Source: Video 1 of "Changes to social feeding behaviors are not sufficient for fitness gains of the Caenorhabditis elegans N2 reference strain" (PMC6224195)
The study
N2 acquired new alleles of two genes, npr-1 and glb-5, after isolation from the wild. Both genes affect oxygen responses and foraging on food. The authors compare N2 with a near isogenic strain, N2 glb-5, npr-1 (CX12311), which carries the ancestral alleles of both genes introgressed from the wild strain CB4856, and measure behaviour, development, feeding and relative fitness.

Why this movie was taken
To record the behaviour of the N2 glb-5, npr-1 strain under altered oxygen. Animals grow on an agar plate with a lawn of E. coli OP50 bacteria in a chamber that sets environmental oxygen, here 10% (ambient is 21%). Companion movies show the same strain at 21% and N2 at both levels. Single greyscale view, with no fluorescent marker described. The movie covers one generation, 3 days; frame interval and scale are not stated, and no clock or scale bar is visible in the two frames seen. Many frames are repeats.

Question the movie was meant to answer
How are the animals distributed on and around the bacterial lawn at 10% oxygen, and does this change over the generation?

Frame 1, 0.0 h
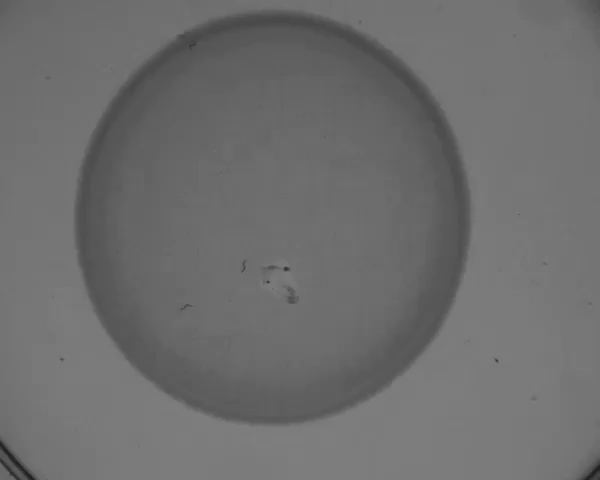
The system is a small *C. elegans* population feeding on an *E. coli* OP50 lawn, whose respiring bacteria both nourish the worms and lower the oxygen around them. In earlier work, the URX, AQR and PQR neurons sense oxygen through soluble guanylate cyclases, and GLB-5, a globin, tunes that sensitivity near ambient levels. The neuropeptide receptor NPR-1 restrains the RMG hub neurons that link these sensors to movement. The high-activity N2 form of NPR-1 suppresses the response, whereas animals with the ancestral alleles typically roam in 21% oxygen and gather at the thick, oxygen-poor lawn border. This movie tests whether 10% oxygen relieves that drive and lets the ancestral-allele strain use the lawn more evenly as a generation grows.

At the start the plate is sparsely populated and the food looks largely intact. The lawn is optically denser at its rim, consistent with thicker bacterial growth there. About three sinuous worms are clear: two in the interior, apart from each other, and one at the border. No clump is visible, but so few animals cannot establish a preference. The disturbed patch near the two interior worms is probably where animals were transferred. Eggs or young larvae could be present but too small to resolve.

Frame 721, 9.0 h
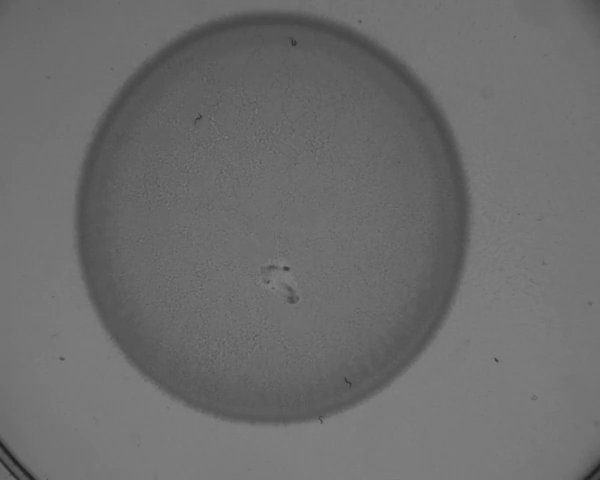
The few founding animals, probably young adults judging by their size, keep exploring the whole lawn without settling or clumping, and from about 1 h they also make short trips just off the food. Roughly four are visible at a time; a faint second worm at the border makes the starting count probably four, not three. Single worms lie outside the rim at about 1.0, 2.0, 3.5 and 4.1 h and are soon back on the bacteria. All four were near the border at 1.5 h, but later some were back in the interior, and at 9 h one is well inside while three are at or near the rim, all separate. Over these hours about half of the sightings are in the interior and slightly fewer at the rim. Ongoing movement therefore coexists with frequent border visits, and 10% oxygen has not abolished border use. Four animals cannot establish a preference.

The worms are probably also reworking their food. Fine tracks and radial streaks inside the rim are already visible within the first minutes, so some may predate the recording, but a granular texture then spreads across the interior, probably from repeated crawling and grazing with bacterial growth contributing. Adults would be expected to lay eggs meanwhile, but eggs would be near or below this resolution, and no larvae can be identified.

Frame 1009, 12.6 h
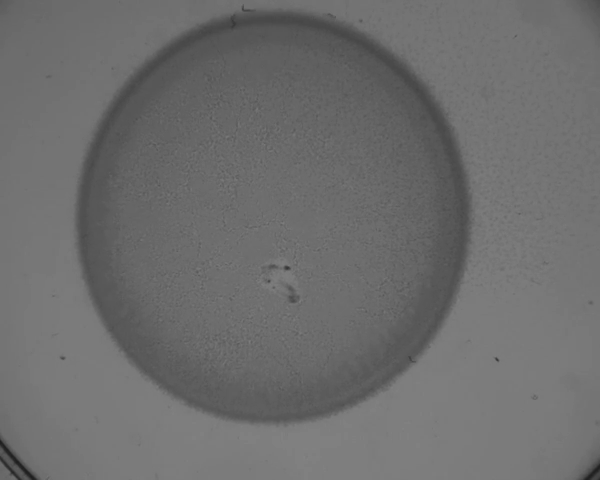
The founders keep foraging as roaming individuals and continue their short trips just beyond the food edge, as they had from the first hours. One worm crosses the upper border by 10.2 h, and others appear just outside it afterwards. Interior visits continue, including one near the disturbed patch at 12.0 h, but at 12.6 h all four visible worms are on or immediately outside the rim. Two of these are close together without forming a clump, and the positions change from sample to sample.

So 10% oxygen has not kept these animals in the interior. The thick rim may offer more food or still lower oxygen, while brief exits could reflect exploration; four worms cannot separate these explanations.

Fine curving tracks persist across the lawn, consistent with continued crawling. Fine speckling has spread over the agar on one side. It could be bacterial microcolonies, perhaps carried out by worms, but its broad, even spread fits condensation too. No eggs or larvae can be identified.

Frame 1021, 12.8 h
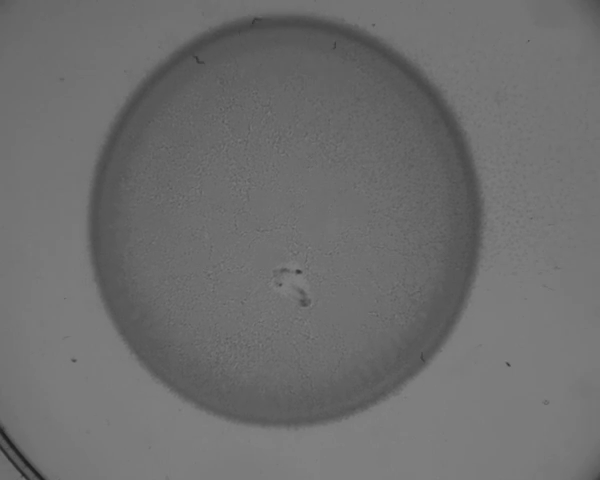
The foragers have come back onto the food: the animals that were on or just outside the upper border at 12.6 h now lie on the rim or just inside it. The pair that had been close together has separated, with one worm probably now well inside the upper rim and the other still at the edge. A third has moved inward from just outside the food. The fourth, on the opposite border, has changed posture but barely travelled relative to the lawn, since the whole plate shifted in view.

The excursions are therefore brief and reversible, and the close pair was probably a passing encounter rather than the start of a clump. Sensing the loss of food could turn worms back, as could lower oxygen in the thick bacteria; the frames cannot separate these. All four remain near the rim, so this is not a return to even lawn use.

The speckling on the agar looks fainter and less extensive, which favours condensation over bacterial microcolonies.

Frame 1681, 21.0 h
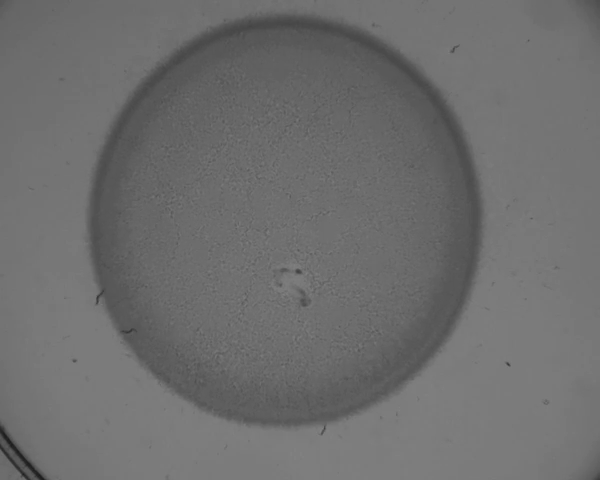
The founders are still roaming alone and now spend more of their time off the food, while their first offspring are probably appearing. At 14.2 h they are split between interior and rim. By 16.9 h three of the four are off the food, yet at 19.7 h all are on the lawn or at its edge, and at 21.0 h two are on the rim and two outside it. An adult is out on the agar in nearly half of the samples after 12.8 h, against about one in seven during the first 10 h. Even the two rim neighbours stay apart. This alternation fits exploration punctuated by feeding; exits could reflect local crowding of bacteria, egg-laying forays or residual oxygen-driven roaming, which these frames cannot separate. It does not show a stable preference for the border at 10% oxygen.

From about 20 h a few tiny bodies shift place between samples on the agar close to the lawn, where none moved at 14-16 h. They are probably the first hatchlings, which fits eggs laid within the first half day, although each is at the limit of resolution. The lawn remains thick, as four grazers would barely deplete it. The agar speckling has vanished by 14.2 h, so it was most likely condensation.

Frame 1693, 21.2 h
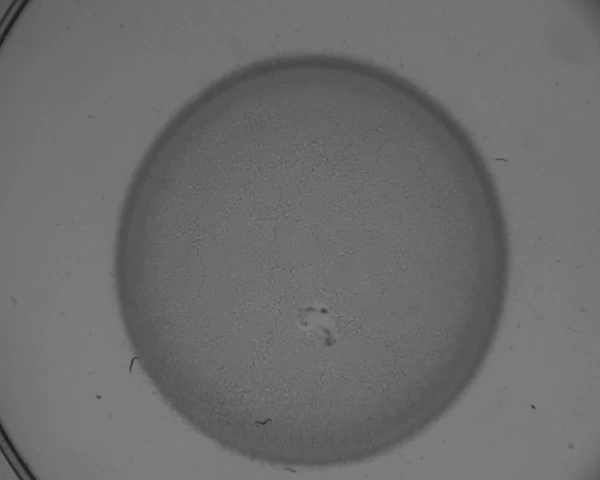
The founders keep roaming along the food edge, and at least one has gone back to grazing inside the lawn. Measured against the lawn, because the plate itself shifted in view, one worm now lies inside the lower rim, where none was visible at 21.0 h. The animal that had been out on the agar is probably the one now closer to the food, though still just beyond the edge. The other two are at or just outside the rim. All four are apart, and individuals cannot be matched with certainty because adults can crawl several body lengths in this time.

This again fits short, reversible exits, with food cues probably drawing animals back. Frequent edge use at 10% oxygen persists, but four adults cannot show whether oxygen or food drives it.

The tiny marks on the agar are a mixture. Several keep their places relative to the lawn and are more likely debris or eggs, but a few small bodies near the lower rim have changed position, as crawling hatchlings would.

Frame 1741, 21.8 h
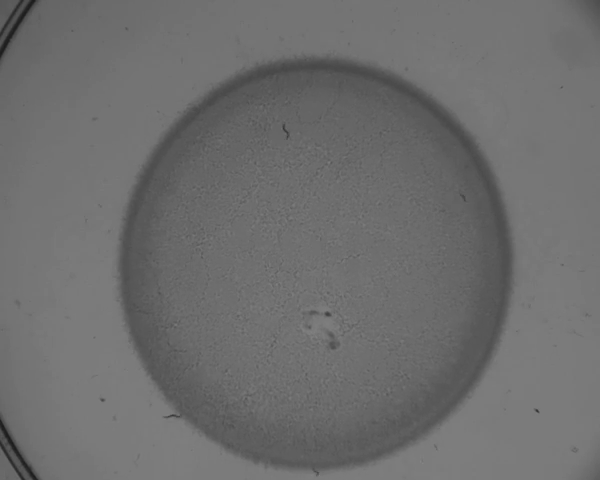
The founders are still roaming, and within this interval they move from the food edge onto the lawn and partly back out. At 21.2 h three are at or beyond the rim. By 21.5 h three graze inside the lawn, and one is then seen out on the agar past the upper edge. At 21.8 h two are in the interior and two are at or just outside the rim. Positions change by many body lengths within minutes, suggesting roaming rather than dwelling, though identities remain uncertain.

The exception is a worm at the lower border that stays near that stretch throughout, probably the same individual, feeding or pausing there. Fresh curved tracks just inside the upper rim show animals crossing and disturbing the thick bacteria.

There is still no clumping. At 10% oxygen the interior is clearly usable, but four animals cannot show whether border visits reflect oxygen or food. Up to about ten tiny bodies change place between samples on the agar just outside the lawn, so a small number of hatchlings is probably crawling there, among other marks that stay fixed.

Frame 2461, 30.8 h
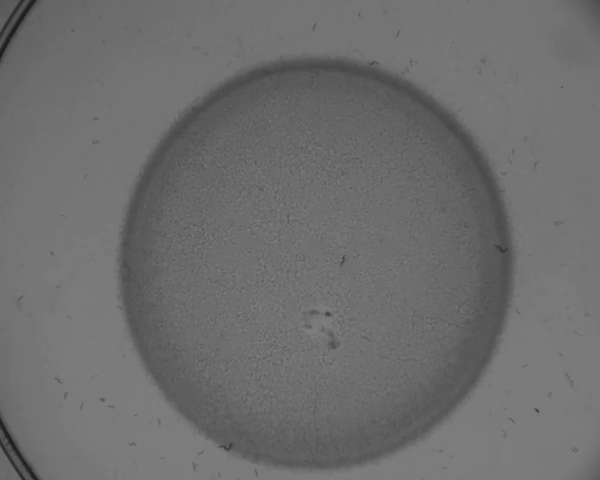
The population is moving from a few founders to founders plus offspring. Small, curved, worm-like bodies, far shorter than the adults, multiply on the agar around the lawn: about ten per sample are moving at 21.8 h and more than fifty by 30.8 h. Their steady shifts in position mark them as young larvae rather than debris. Continued hatching and growth into view could both raise the number.

The larvae are mainly off the food, and at first almost all lie in a belt close to the rim. This is largely a true bias: from about 27 h, bodies with the contrast they show on agar should also be detectable against the granular interior, where far fewer are seen. Larvae buried in the thick rim could still be missed. Adults may have laid eggs during their excursions, or hatchlings may have left the bacteria, possibly in response to oxygen or carbon dioxide.

The adults still roam singly. Several use the interior at 26.3-29.3 h, but at 30.8 h one is inside and three are at the rim. With no clumping, 10% oxygen still permits both interior and border use.

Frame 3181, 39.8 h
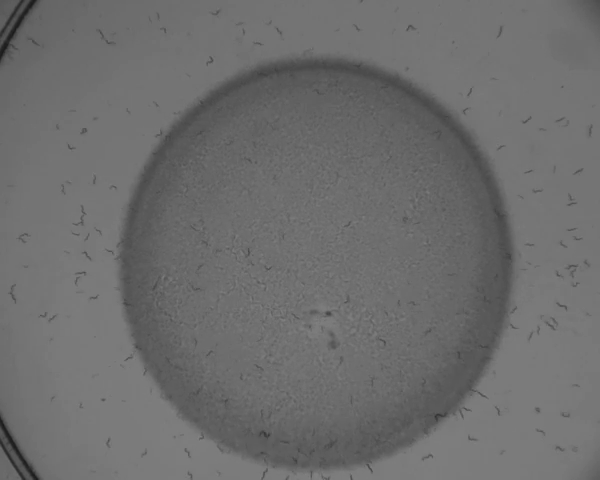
The offspring are growing and now dominate the population, and they use both food and bare agar. Bodies on the agar become longer, darker and more numerous through 39.8 h, fitting larval growth plus continued hatching; typical visible length rises by a third or more, though stage cannot be read without a scale. A few larvae are inside the lawn by about 31 h, and by 39.8 h around fifty are spread across it. They may have moved in or hatched there, and the rise is too large to be only a matter of better visibility.

Many larvae nevertheless remain well outside the rim, where they are still roughly twice as many as in the interior. With 10% oxygen around the plate, bacterial respiration could push the lawn below the oxygen that worms prefer in other work, driving some out. Low ambient oxygen is not required for this, however, since N2 larvae in the companion movie at 21% oxygen also collect off the lawn. Avoidance of bacterial carbon dioxide, eggs laid outside and exploration are alternatives.

Larvae gather loosely along the lower border and in patches on the agar, without tight clumps. The few recognisable adults still alternate between interior and rim, with two near the lower rim at 39.8 h. The lawn shows no obvious depletion.

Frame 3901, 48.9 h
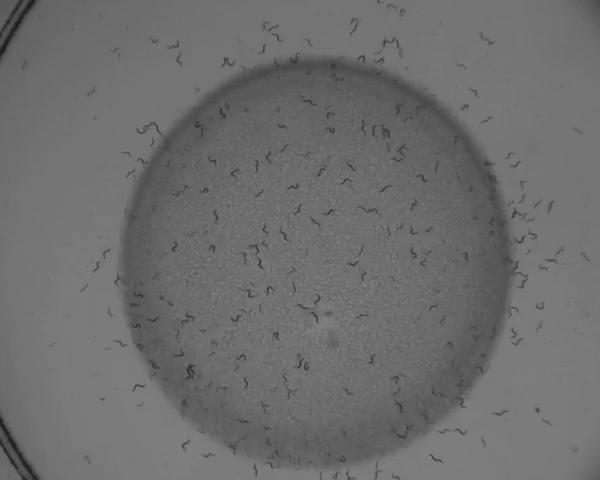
The growing offspring are moving onto the food, turning a mostly off-lawn brood into one spread across the lawn. Through 41.3 h many larvae are still far out on the agar. By 42.8-44.3 h they accumulate along the lower lawn, many lying across the edge at 45.8 h, and by 47.3-48.9 h they occupy the whole interior. Between about 40 and 48 h the visible animals off the food fall from about a hundred to about sixty, while those in the interior more than double from about fifty. Inward movement explains only part of that gain; larvae already in the bacteria, or hatched there, probably grew or emerged into view as well. Most of the remaining stragglers lie within a few body lengths of the rim.

Larger larvae may be more strongly drawn to food or tolerate the lawn better; alternatively, slowing bacterial respiration may have raised oxygen or lowered carbon dioxide within it. Neither gas was measured there. The dark rim has just begun to pale, most clearly along the lower edge where the larvae gathered, so grazing may be starting to thin the thickest bacteria.

The larvae are longer and darker, so adults are now hard to pick out. Despite the crowd, they mostly stay separate, with only small, loose groups. That fits 10% oxygen weakening the aggregation drive.

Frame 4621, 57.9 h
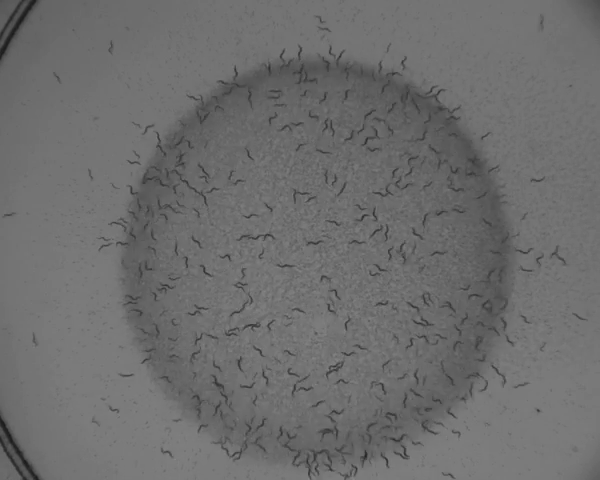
The brood is now mainly growing on the food as dispersed grazers. The median visible body lengthens by roughly a quarter between 48.9 and 57.9 h, and most of the rise in worm cover comes from this growth. The number off the food falls only modestly, from about sixty to about forty or fifty, so the main move onto the lawn was already over. By age, many are probably late larvae, though stage cannot be read directly.

The whole interior stays occupied, but the rim becomes relatively more crowded: worm cover there is about equal to the centre at 49 h and about one and a half times it from 55 h. The bias is strongest along the lower border, where animals touch and cross in a loose band without forming a tight clump. At 10% oxygen, then, border use continues without excluding the interior or driving strong aggregation; thicker food could explain the band as well as oxygen.

Feeding and crawling are probably thinning the bacteria. The dark rim pales steadily through the interval and the disturbed patch fades, although a lawn remains. Fine agar speckling builds up from about 53 h on all sides of the lawn; it could be condensation or bacteria carried out by worms, and should not be counted as new hatchlings.

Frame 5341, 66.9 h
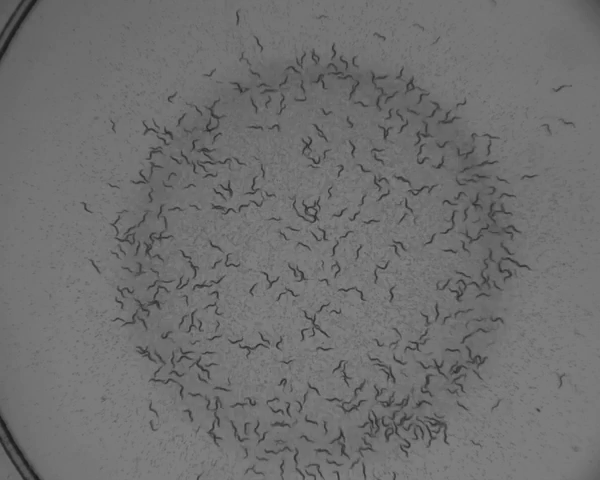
The brood is maturing into larger grazers that are visibly wearing down their food. Bodies lengthen and thicken through 66.9 h and reach the founders' length by about 60-63 h, so many are probably late larvae or young adults. The lawn's dark rim keeps paling, and by about 62 h it is no longer denser than the lawn just inside it, leaving a ragged, broken band. Bacteria there are probably being eaten and dispersed faster than they grow.

The worms use the whole lawn but favour the margin. Their cover at the rim relative to the centre peaks near 60 h at almost twofold and stays around one and a half throughout, so this is a moderate bias that hardly changes while the rim food disappears. A crowded patch of touching, partly aligned worms lies near the lower border at 66.9 h. It was absent a few minutes earlier, and other parts of the lawn reach similar crowding in these hours, so it looks like a passing encounter rather than a forming clump. Remaining rim bacteria could attract worms, as could oxygen lowered by crowded bacteria and animals. Growing food shortage now confounds any reading of oxygen preference.

Agar speckling thickens on all sides of the lawn and the agar just outside the edge darkens slightly, which makes bacteria carried out by worms more plausible than condensation alone.

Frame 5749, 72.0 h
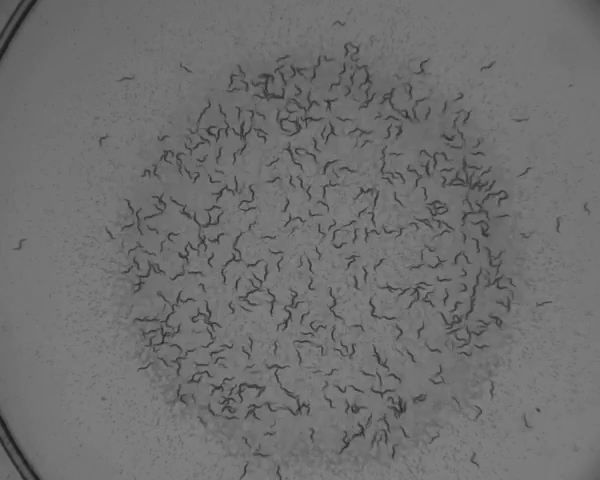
The brood now spreads more evenly over the whole lawn as loosely spaced grazers, and the moderate bias toward the margin fades. Worm cover at the rim falls from more than one and a half times that of the centre near 67 h to about equal by 71.6 h, as the centre fills. The crowded patch near the lower border has already dispersed in the next sample, within about ten minutes. Looser gatherings then form and break up elsewhere along the margin, and the lower centre thins around 70.3 h before refilling. By 72.0 h worms cover the interior fairly evenly, touching often and forming short chains but no lasting clump, while only a minority roam the agar.

The original dense rim is now almost gone, with the whole lawn thinner, probably from grazing. At the same time the edge is blurred and the agar just outside it is more speckled and darker, so worms are probably spreading bacteria outward. Much of the lower margin is lightly occupied although a darker, lumpy, probably bacterial band remains there, so thick bacteria alone do not hold the animals.

Probably near adulthood by age, these ancestral-allele animals use both border and interior at 10% oxygen. This fits weak oxygen-driven aggregation, perhaps through less URX-RMG drive, but crowding and food loss also shape distribution. No next-generation larvae can be identified.

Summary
*C. elegans* feed on respiring bacteria that can lower local oxygen. In other work, URX, AQR and PQR sense oxygen, GLB-5 sharpens that response near 21% (PMC3868554), and NPR-1 restrains the RMG hub that links it to roaming and aggregation (PMC4440410). In this strain the ancestral alleles leave that drive strong at 21% oxygen.

Here, about four founders roamed singly across interior, rim and nearby agar, with brief, reversible exits from the first hour that became commoner after 13 h. The first hatchlings probably crawled near the rim from about 20 h, and larvae were numerous by 27.8-30.8 h, most of them off the food. Between about 41 and 49 h the brood drew in, and by 48.9 h it occupied the whole interior. As the animals grew they thinned the lawn: the dark rim paled from about 46 h and no longer stood out by about 62 h, probably through grazing and dispersal. Worm cover leaned toward the rim from about 55 h, almost twofold at 60 h, and evened out after 67 h. A crowded patch at 66.9 h lasted only minutes. At 72.0 h hundreds of worms covered the lawn, often touching, without a lasting clump.

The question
The movie answers the descriptive question clearly. At 10% oxygen the distribution changes over the generation. Founders divide their time between interior and border, with some trips onto agar. Young larvae lie mostly off the lawn (about 21-41 h). The brood then spreads over the food, with a moderate excess at the edge (about 55-67 h), and finally covers the lawn evenly (72.0 h). The border never excludes the interior, and gatherings are short-lived.

The companion movies supply the comparison. At 21% oxygen the same strain keeps about 94% of founder sightings at the rim, against about 45% here, and its larvae line the rim in tight clumps: at matched worm cover more than half lies in large clusters, against almost none here. N2 at 10% behaves much like this movie. So 10% oxygen goes with loss of bordering and clumping in ancestral-allele animals, as reported for the Hawaiian strain (PMC3937155). With one plate per condition, and age, crowding and food changing too, this supports oxygen as the cause without proving it.

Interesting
1. Young larvae stay mostly off the food, then enter the lawn between about 41 and 49 h. N2 larvae do the same at both oxygen levels, but this strain at 21% keeps its larvae on the rim. One guess is avoidance of bacterial carbon dioxide, which in other work grows stronger as oxygen falls (PMC3868554). Alternatively, roaming founders laid eggs outside. I am confident of the shift, but not of its cause. Mapped egg positions, gas readings in the lawn and larvae unable to sense carbon dioxide would separate these.

2. The rim wears away while speckling and a darker halo build up around the lawn from about 53 h, on all sides and without fading as the earlier condensation did. Worms may carry bacteria outward and so widen their feeding area. Confidence is moderate. Fluorescent OP50, with and without worms, would test it.

3. The dense patch at 66.9 h appears and disperses within about fifteen minutes, whereas clumps are a lasting feature at 21%. Worms at 10% may meet by chance or over remaining food without enough drive to hold together. I am confident it was transient but unsure why. Stepping oxygen from 10% to 21% on a crowded plate, with and without RMG silenced, would test whether encounters then become clumps.

